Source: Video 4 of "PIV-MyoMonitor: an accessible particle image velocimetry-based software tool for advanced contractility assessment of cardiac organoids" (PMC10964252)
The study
The authors wrote software that measures the motion of beating cardiac models made from human induced pluripotent stem cells. It compares small image windows between consecutive frames (particle image velocimetry) to obtain displacement velocity.

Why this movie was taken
It is the software's "rawCombine" output, made before the user cleans up the data, for one cardiac organoid (probably from the C2N3 line, about day 30, no drug stated). Right: transmitted-light, unstained video of the organoid in its well. Left: a fixed plot titled "Contraction-Relaxation Velocity" (µm/s against seconds, without tick values), with its peaks numbered 1 to 14. A green vertical line appears at the left edge of the plot in the first frame and at the right edge in the last; it marks the current time. No clock or scale bar is printed, and the frame interval is not stated for this file.

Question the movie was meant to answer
How does each numbered peak in the raw trace relate to what the organoid is visibly doing at that moment?

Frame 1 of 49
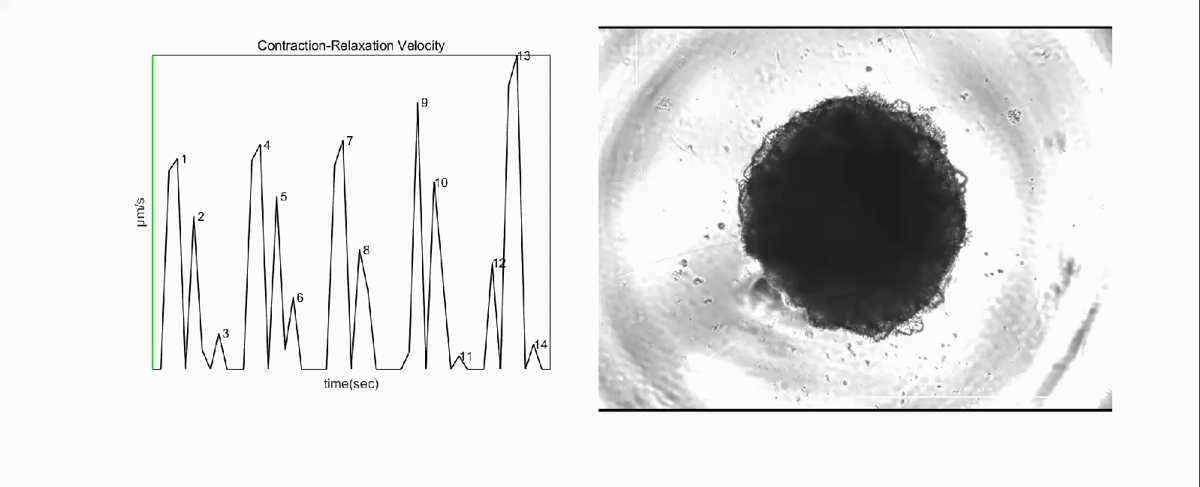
The organoid is a compact ball of human iPSC-derived cardiac tissue, and it appears to be at rest between beats, with its cardiomyocytes relaxed. The time marker stands at the start of the trace, where velocity is on the baseline, although a single frame cannot itself show stillness.

The tissue is too thick to transmit much light, so individual myocytes are hidden. Only the ragged rim, with its translucent, thin-walled bulges and loose cells, offers texture to follow. The identity of those rim cells cannot be told without a stain.

In cardiac tissue generally, an action potential spreads through gap junctions, calcium enters and triggers release from the sarcoplasmic reticulum, and sarcomeres shorten together. Pumping calcium back out of the cytosol then lets the tissue relengthen. A beat should therefore give two bursts of speed, inward and outward, with a near-stop at peak shortening.

The plotted trace contains five clusters, probably five beats. Peaks 1, 4, 7 and 9 would be contractions, and 2, 5, 8 and 10 relaxations. Small peaks such as 3, 6 and 11 could be late recoil or noise, and the last cluster, with small 12 before tall 13, breaks the pattern. Because the trace plots speed without direction, the rim must show which is which.

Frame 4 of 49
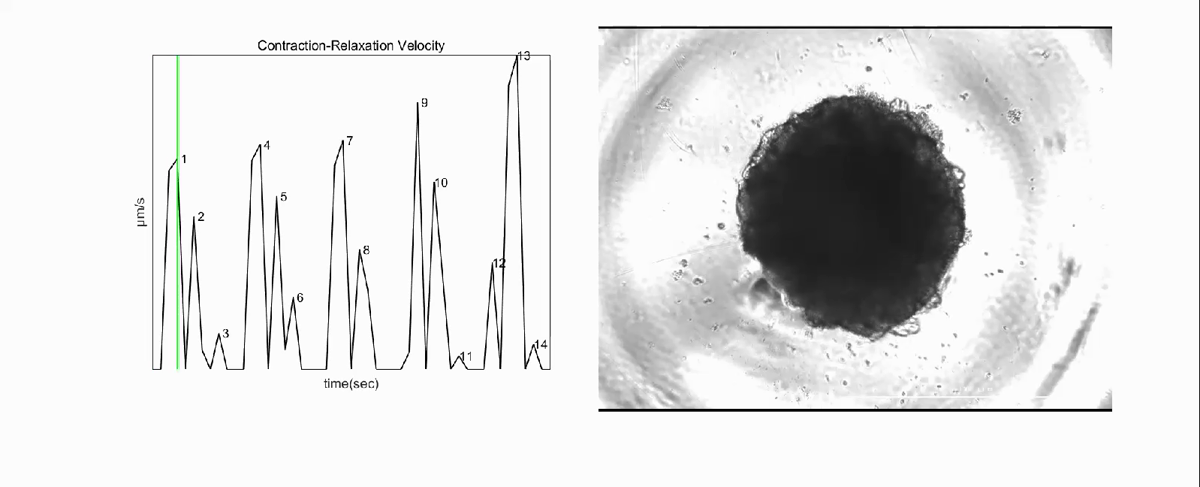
The organoid has begun its first beat: its myocytes are probably shortening, and the visible rim lurches to one side rather than drawing in evenly. By peak 1 the upper-right margin is tucked in and more folded, the left margin has moved outward, and both the top and the lower rim have slid leftward. The rim moves by about 1% of the organoid's diameter on average, mostly as a shared leftward shift, while the outlined area hardly changes. The earlier "inward" burst therefore needs qualifying. Uneven shortening could tug or roll the ball sideways, yet real deformation must contribute too, because the lower-left rim hardly moves. Well debris stays essentially in place, so this is not stage drift.

The tissue is still through the flat baseline and up to the shoulder of the trace, and all the displacement comes in the single step from shoulder to peak 1. This fits contraction, but it suggests that each velocity value belongs to the step that follows it. With only one step on the rise, activation cannot be traced across the tissue.

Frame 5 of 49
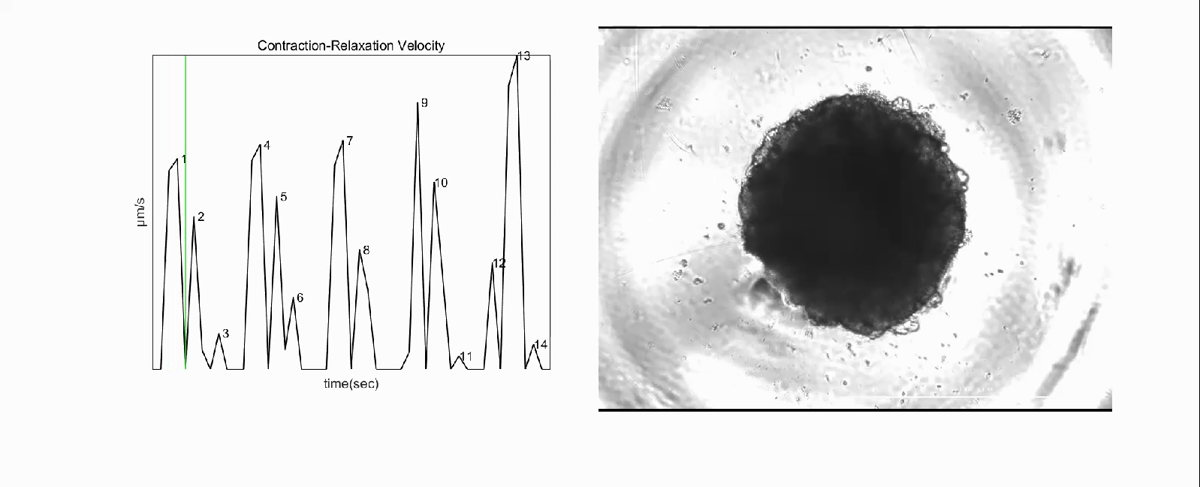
The organoid reverses direction at its upper-right rim but swings past its starting form instead of returning to it. The upper-right rim, tucked in at peak 1, moves outward beyond its resting position and its small bulges come back into view, while the left margin draws back in and the lower rim moves further inward. The rim as a whole remains displaced from rest by about 0.8% of the diameter, and the swing includes a slight clockwise turn. This is therefore not simple relengthening: shortening may be continuing elsewhere in the tissue and pulling the early-moving side outward, or the stretched tissue may be recoiling and overshooting, with some rolling of the ball.

The marker now sits in the near-zero trough before peak 2, where a hold at peak shortening was expected, yet the tissue has plainly moved since the previous frame. If each value belongs to the following step, the shoulder would cover the first displacement and peak 1 this swing. That weakens the earlier reading of peak 1 as the first inward movement, though imperfect alignment between video and trace remains possible. The next step tests this: little movement would support the offset.

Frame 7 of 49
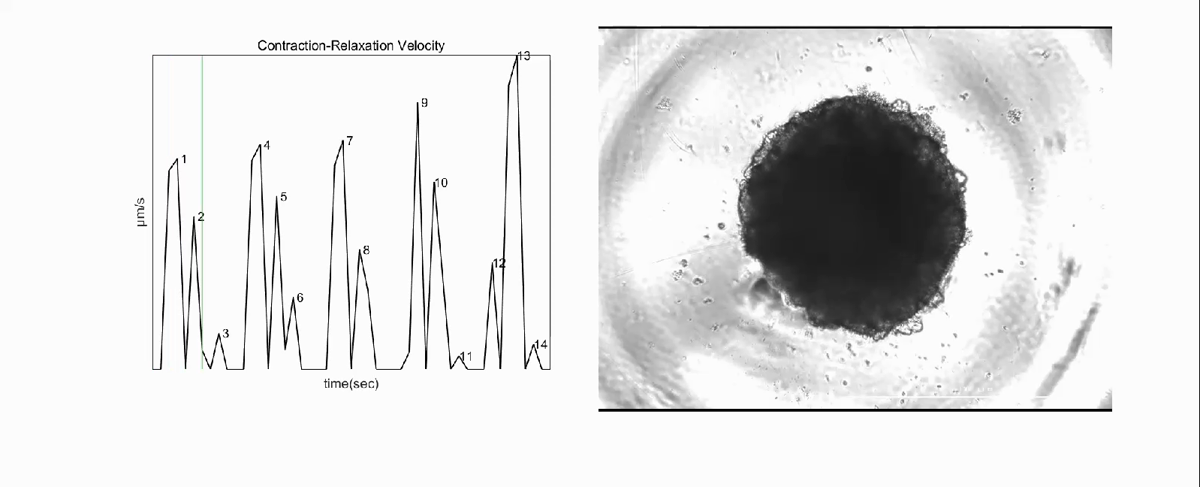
The organoid returns most of the way to its resting form, its myocytes probably losing tension as calcium is cleared. The movement comes entirely in the step after peak 2: the upper-right rim and its bulges settle inward and downward, while the lower rim moves outward and slides back to the right. This leaves the rim within about a fifth of its previous displacement from rest, so peak 2 probably describes relaxation. Unequal motion around the rim argues against rigid drift of the whole ball, although a slight roll could contribute.

The step from the trough to peak 2 shows no movement at all, even though the rim moved by roughly 1% of the diameter just before it and nearly as much just after. Living tissue could be caught at a turning point, but complete stillness between two fast movements could equally be a repeated camera frame, so it should not yet be read as a sustained contraction.

Either way, near-zero velocity in the trough describes the following still step, and peak 2 the return after it. The one-step offset gains support.

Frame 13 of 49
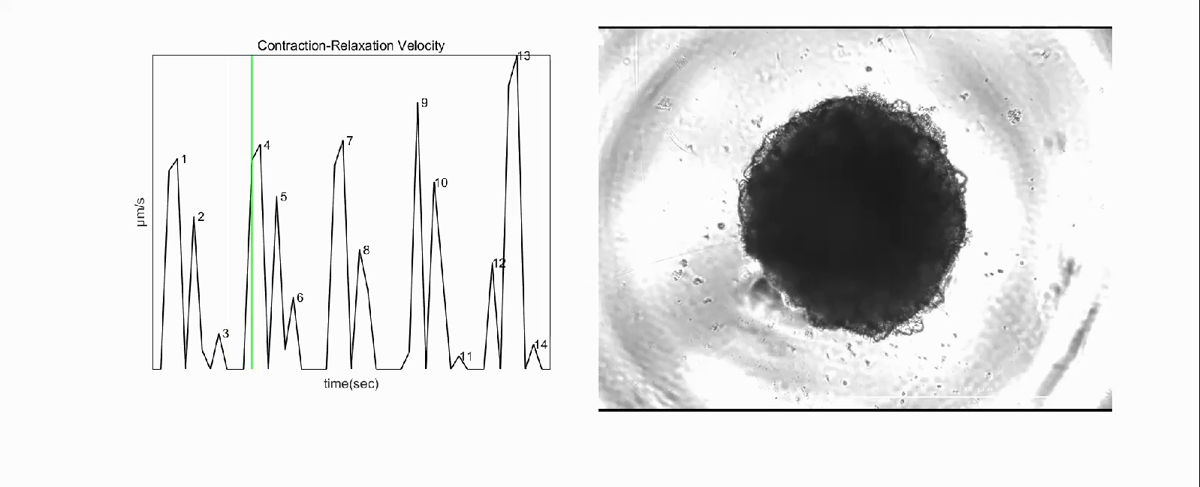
The organoid finishes relaxing and then rests, its myocytes presumably low in cytosolic calcium. The rim continues the return by two small, shrinking movements, of about 0.1% and then 0.05% of the diameter, the top settling inward and the lower rim outward. Such a decaying tail fits the last tension disappearing from elastic tissue. It then stays in the form it had before the beat, which confirms this as the resting shape.

Peak 3 does not report this tail. The settling is almost over before the marker reaches peak 3, and in the step after it the rim is practically still while fine texture changes everywhere at once, including the empty well. Peak 3 is therefore probably an image-refresh artefact rather than a contraction or recoil.

The marker has reached the shoulder of peak 4, yet the tissue still looks at rest, as at the first shoulder, which again supports a one-step offset. In iPSC-derived myocytes, spontaneous diastolic depolarisation can trigger the next beat, but the electrical activity is not visible here.

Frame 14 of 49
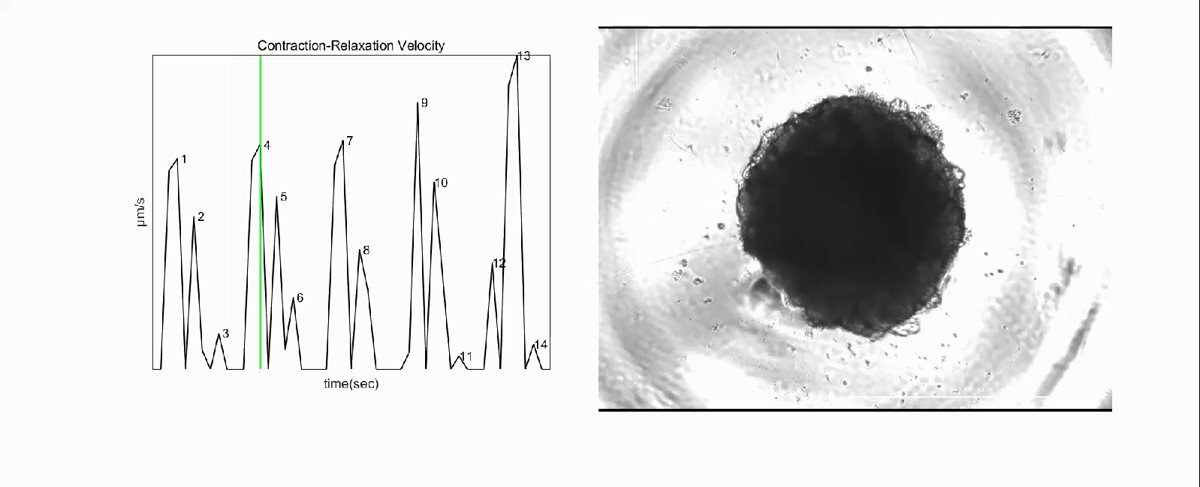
The organoid begins its second beat, and its myocytes probably shorten together as calcium rises, much as in the first. The same parts of the rim respond: the upper-right margin draws in and folds, with a deeper notch above the right-hand bulge, while the left margin moves outward. The displacement matches the first beat's almost exactly, so the deformation pattern is reproducible, probably set by the tissue's architecture or attachment, and the camera caught both beats at nearly the same phase. Most of the motion is again a shared leftward shift, so a sideways roll or tug accompanies the local tuck.

The lower rim slides leftward, reversing its rightward slide after peak 2. That supports peak 2 as the return toward rest.

The marker goes from the shoulder to peak 4 during this movement. With a one-step offset, the shoulder value describes this shortening, and peak 4 describes what comes next; without one, peak 4 describes it. The interval fits both, so a large movement in the next step, as the marker drops into the trough, would favour the offset.

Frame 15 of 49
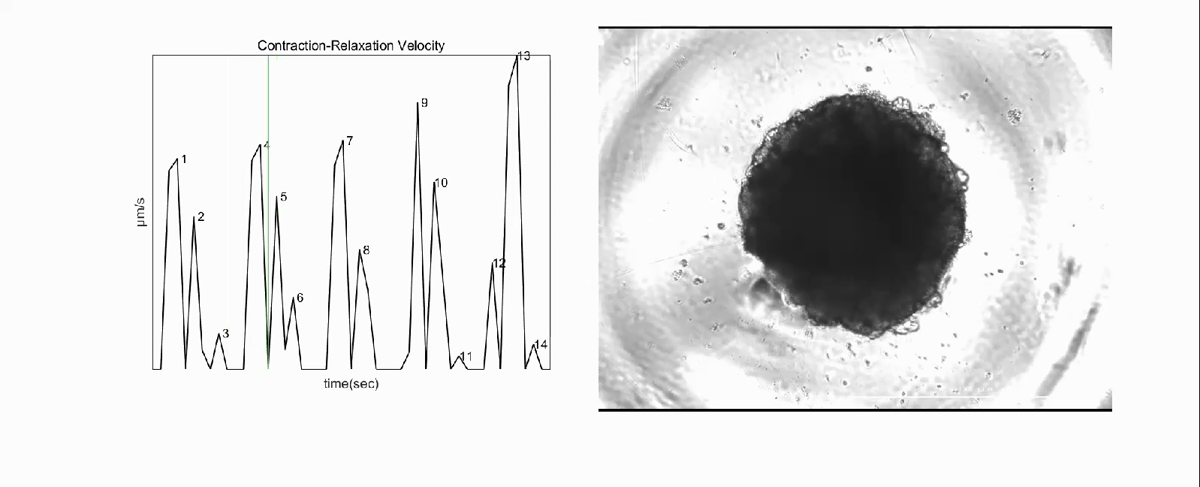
The organoid changes direction within its second beat and swings into a second shape, making the large movement predicted for the step into the trough. The upper-right rim moves outward, its small bulge reappearing as the notch opens, while the left margin draws in. Near-zero velocity at the marker cannot describe this step, so the one-step offset gains strong support: the shoulder would cover the first shortening, and peak 4 this swing.

The swing is not a return to rest. The lower rim moves further inward instead of back out, and the upper-right rim passes beyond its resting position, as in the first beat. Continuing contraction could do this, perhaps as tension builds later in other parts of the tissue and pulls the early-shortening side outward. Elastic recoil or a small roll of the ball could still contribute.

With the offset, the trough predicts no movement in the next step, and peak 5 predicts the return in the step after it.

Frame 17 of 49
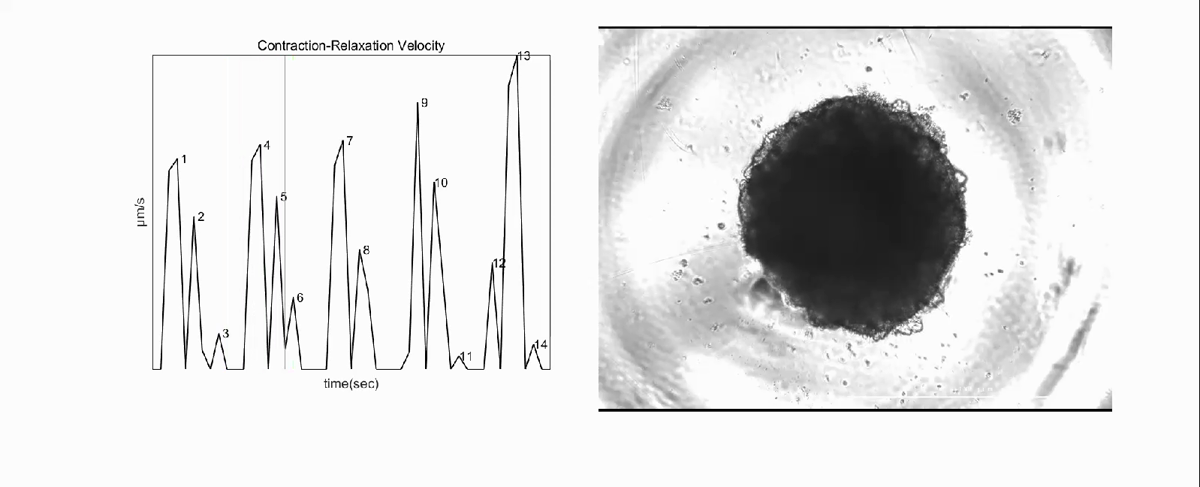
The organoid moves back from its second shape, probably relaxing as its myocytes clear calcium and lose tension. The return comes wholly in the step after peak 5: the upper-right rim settles inward and downward, hiding its small bulge again, while the lower rim moves outward and slides rightward. It repeats the movement after peak 2 closely and brings the rim back to within about a fifth of its displacement from rest, as expected of elastic tissue regaining its resting form.

Before that, the rim does not move at all as the marker climbs from the trough to peak 5. A beating tissue is unlikely to stop so completely at the same place in two beats, between two fast movements, so the still step is probably a repeated camera frame rather than a hold at peak shortening. The trough and peak 5 still describe the steps that follow them, and the one-step offset holds through two beats.

The organoid is not expanding on all sides. Its upper and lower rims move the same way, so a small roll or displacement of the ball probably contributes. If peak 6 is residual relaxation, a small further shift should follow it.

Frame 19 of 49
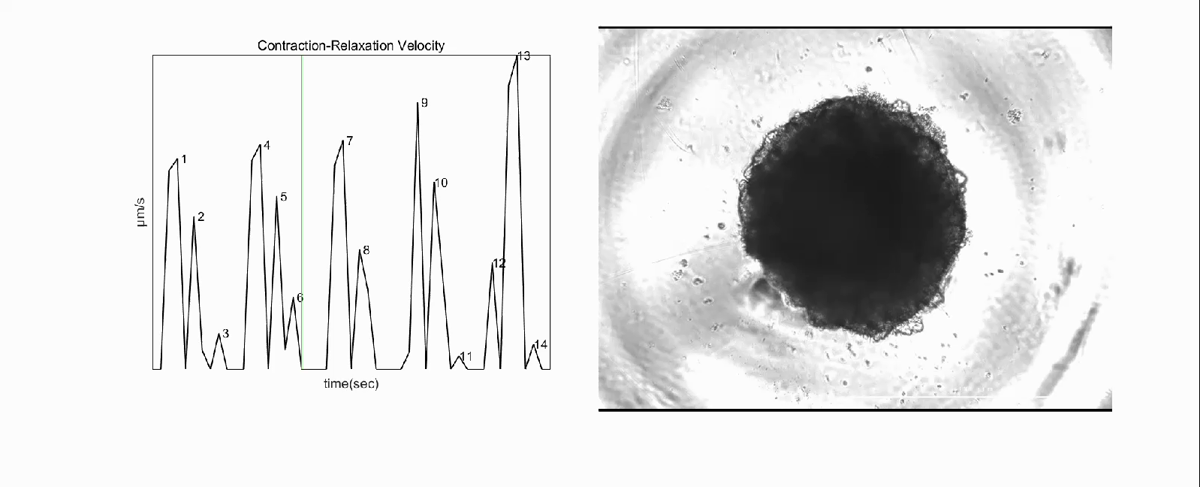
The organoid completes its second relaxation with a small settling tail, the last of its myocytes' tension presumably disappearing. The top of the rim settles slightly inward and the lower rim slightly outward, by about 0.1% of the diameter in the first step and half as much in the second. The tail repeats the first beat's and lies near the limit of what the eye can see.

Peak 6 is not a fair measure of it. The larger settling step carries the low value just before peak 6, whereas the smaller one falls in the step after peak 6 itself. In that step fine texture also changes across the whole picture, including the empty well, as it did after peak 3. Peak 6 is therefore probably inflated by this image refresh, and not a separate after-contraction: no inward tuck accompanies it.

Like peak 3, peak 6 should not be counted as a beat. The marker is now back at baseline, where the tissue should hold this shape until the third beat.

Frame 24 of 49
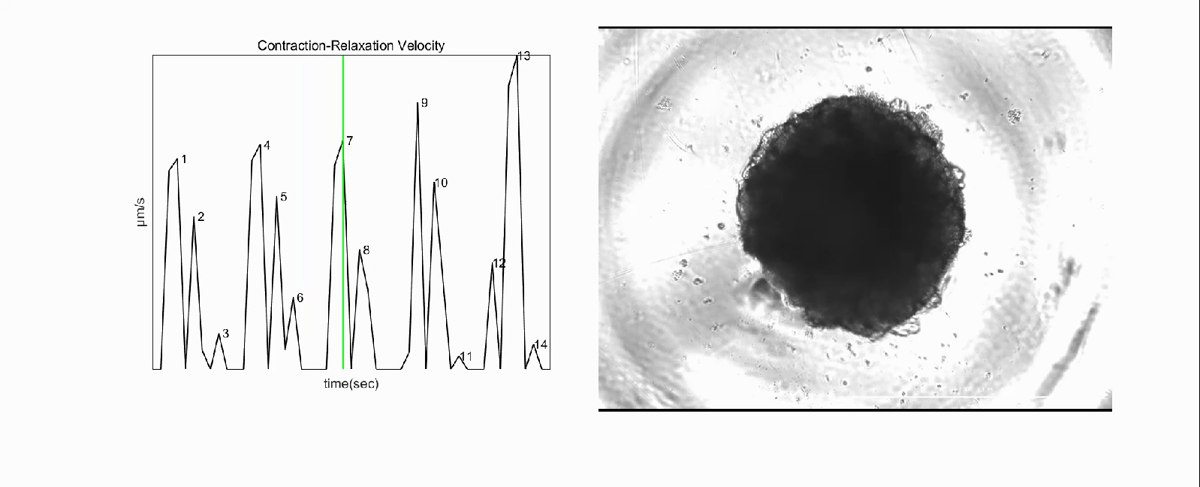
The organoid stays at rest through the flat baseline, then starts its third beat, its myocytes probably shortening together as calcium rises. As predicted, the rim keeps its settled shape and shows no visible creep, even with the marker on the shoulder of peak 7. In the single step from shoulder to peak, the upper-right margin tucks in and its notch deepens, the lower-rim bulge draws inward and flattens, and the left margin edges slightly outward.

This first shape has now appeared three times, ten frames apart, which suggests a steady pacemaker rhythm and a consistent route of deformation. Whether the same cells start each beat cannot be seen, and a small roll could repeat just as regularly.

Stillness up to the shoulder again fits the one-step offset, which would make peak 7 describe the coming swing into the second shape. Peak 8 is lower than 2 or 5 and has a shoulder on its falling side, so relaxation may be spread over two steps this time.

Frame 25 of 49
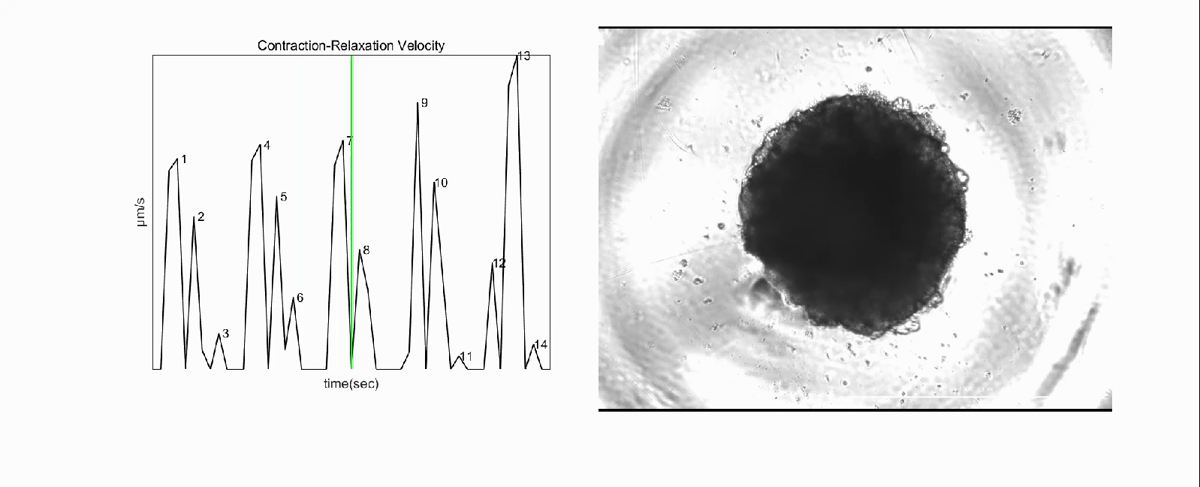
The organoid swings into its second shape, as predicted, so its third beat follows the same two-stage course as the first two. The upper-right small bulge reappears, the right-hand bulge moves outward and down, and the left margin draws in while the lower rim edges slightly further inward. Movement this large while the marker drops into the trough again fits the one-step offset, with peak 7 describing the swing.

The swing also has a turning component of a little over half a degree: the upper-left rim rises, the top slides right and the right side descends, while the lower rim shifts little. The ball's outline hardly shrinks, so my earlier suggestion of continuing contraction needs softening. Uneven shortening may twist or tilt the organoid about a lower contact point, but elastic recoil after the first tuck remains possible, and attachment cannot be seen.

With the offset, the trough predicts another still step, probably again a repeated frame, and then a return spread over peak 8 and its falling shoulder.

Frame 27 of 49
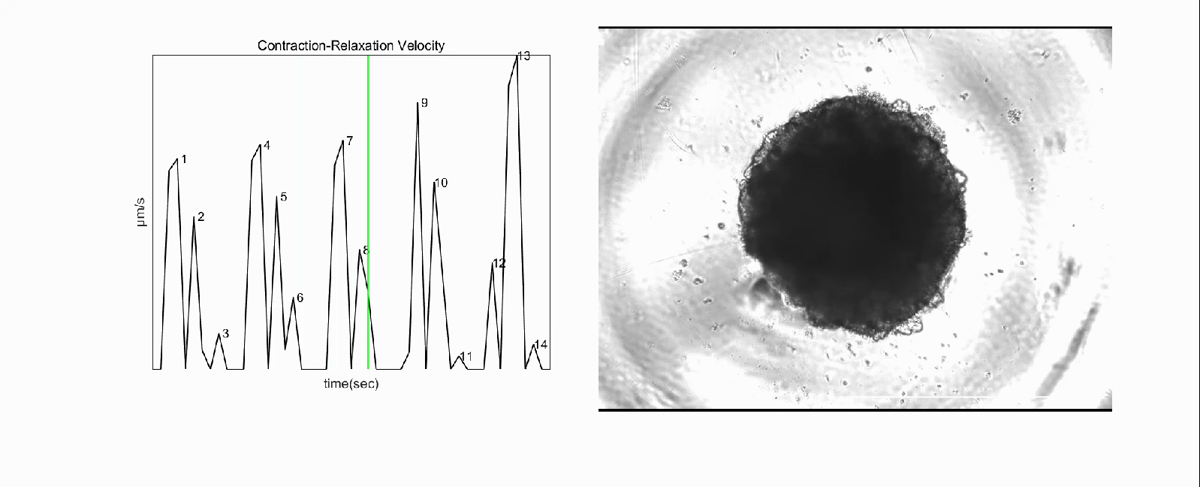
The organoid begins to return from its second shape, so its third beat is probably entering relaxation as its myocytes clear calcium. The movement comes in the step after peak 8: the upper-right margin settles inward and hides its small bulge again, and the lowest rim edges outward and slides rightward. It is somewhat smaller than the returns of the first two beats, in keeping with the lower peak, because the preceding swing had already carried the rim a little nearer to rest.

In the step before it, from trough to peak 8, the rim does not move at all. This complete stillness has now fallen at the same point in three beats, ten frames apart, which fits a repeated camera frame better than a contraction held without the slightest motion. Any true hold is shorter than these images can show. The one-step offset therefore holds through a third beat, with peak 8 describing the return.

The falling shoulder has only just been reached, so its movement should come in the next step. A further small settling would support a return with a tail, as expected if tension decays unevenly through the tissue. A small roll still cannot be excluded.

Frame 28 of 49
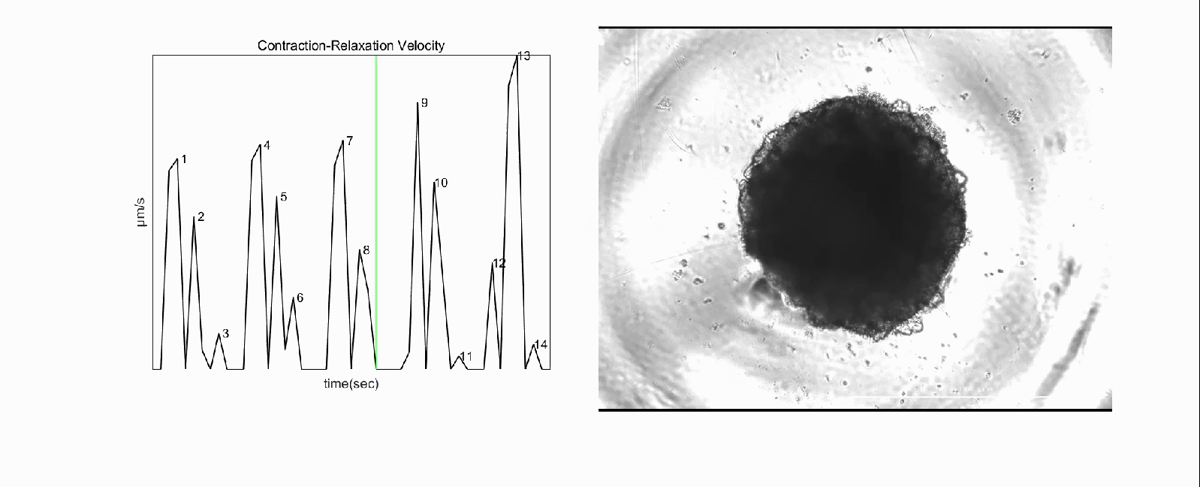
The organoid finishes its third relaxation with a small settling tail, the remaining tension in its myocytes presumably decaying. The top of the rim settles slightly inward and the lower rim slightly outward, by about 0.1% of the diameter, which continues the direction of the return. The same tail followed the first two beats and is barely visible by eye.

The further settling predicted for the falling shoulder is therefore present, which supports the one-step offset. The shoulder nevertheless exaggerates it: it stands about two-thirds as high as peak 8, yet the rim moves only about a sixth as far. Fine texture changes again over the whole picture, including the empty well, nine frames after the similar change at peak 6, so image refresh probably adds to the measured speed. The broad flank of peak 8 should not be read as a much slower relaxation.

The marker is now at baseline, so the tissue should hold this shape until the fourth beat.

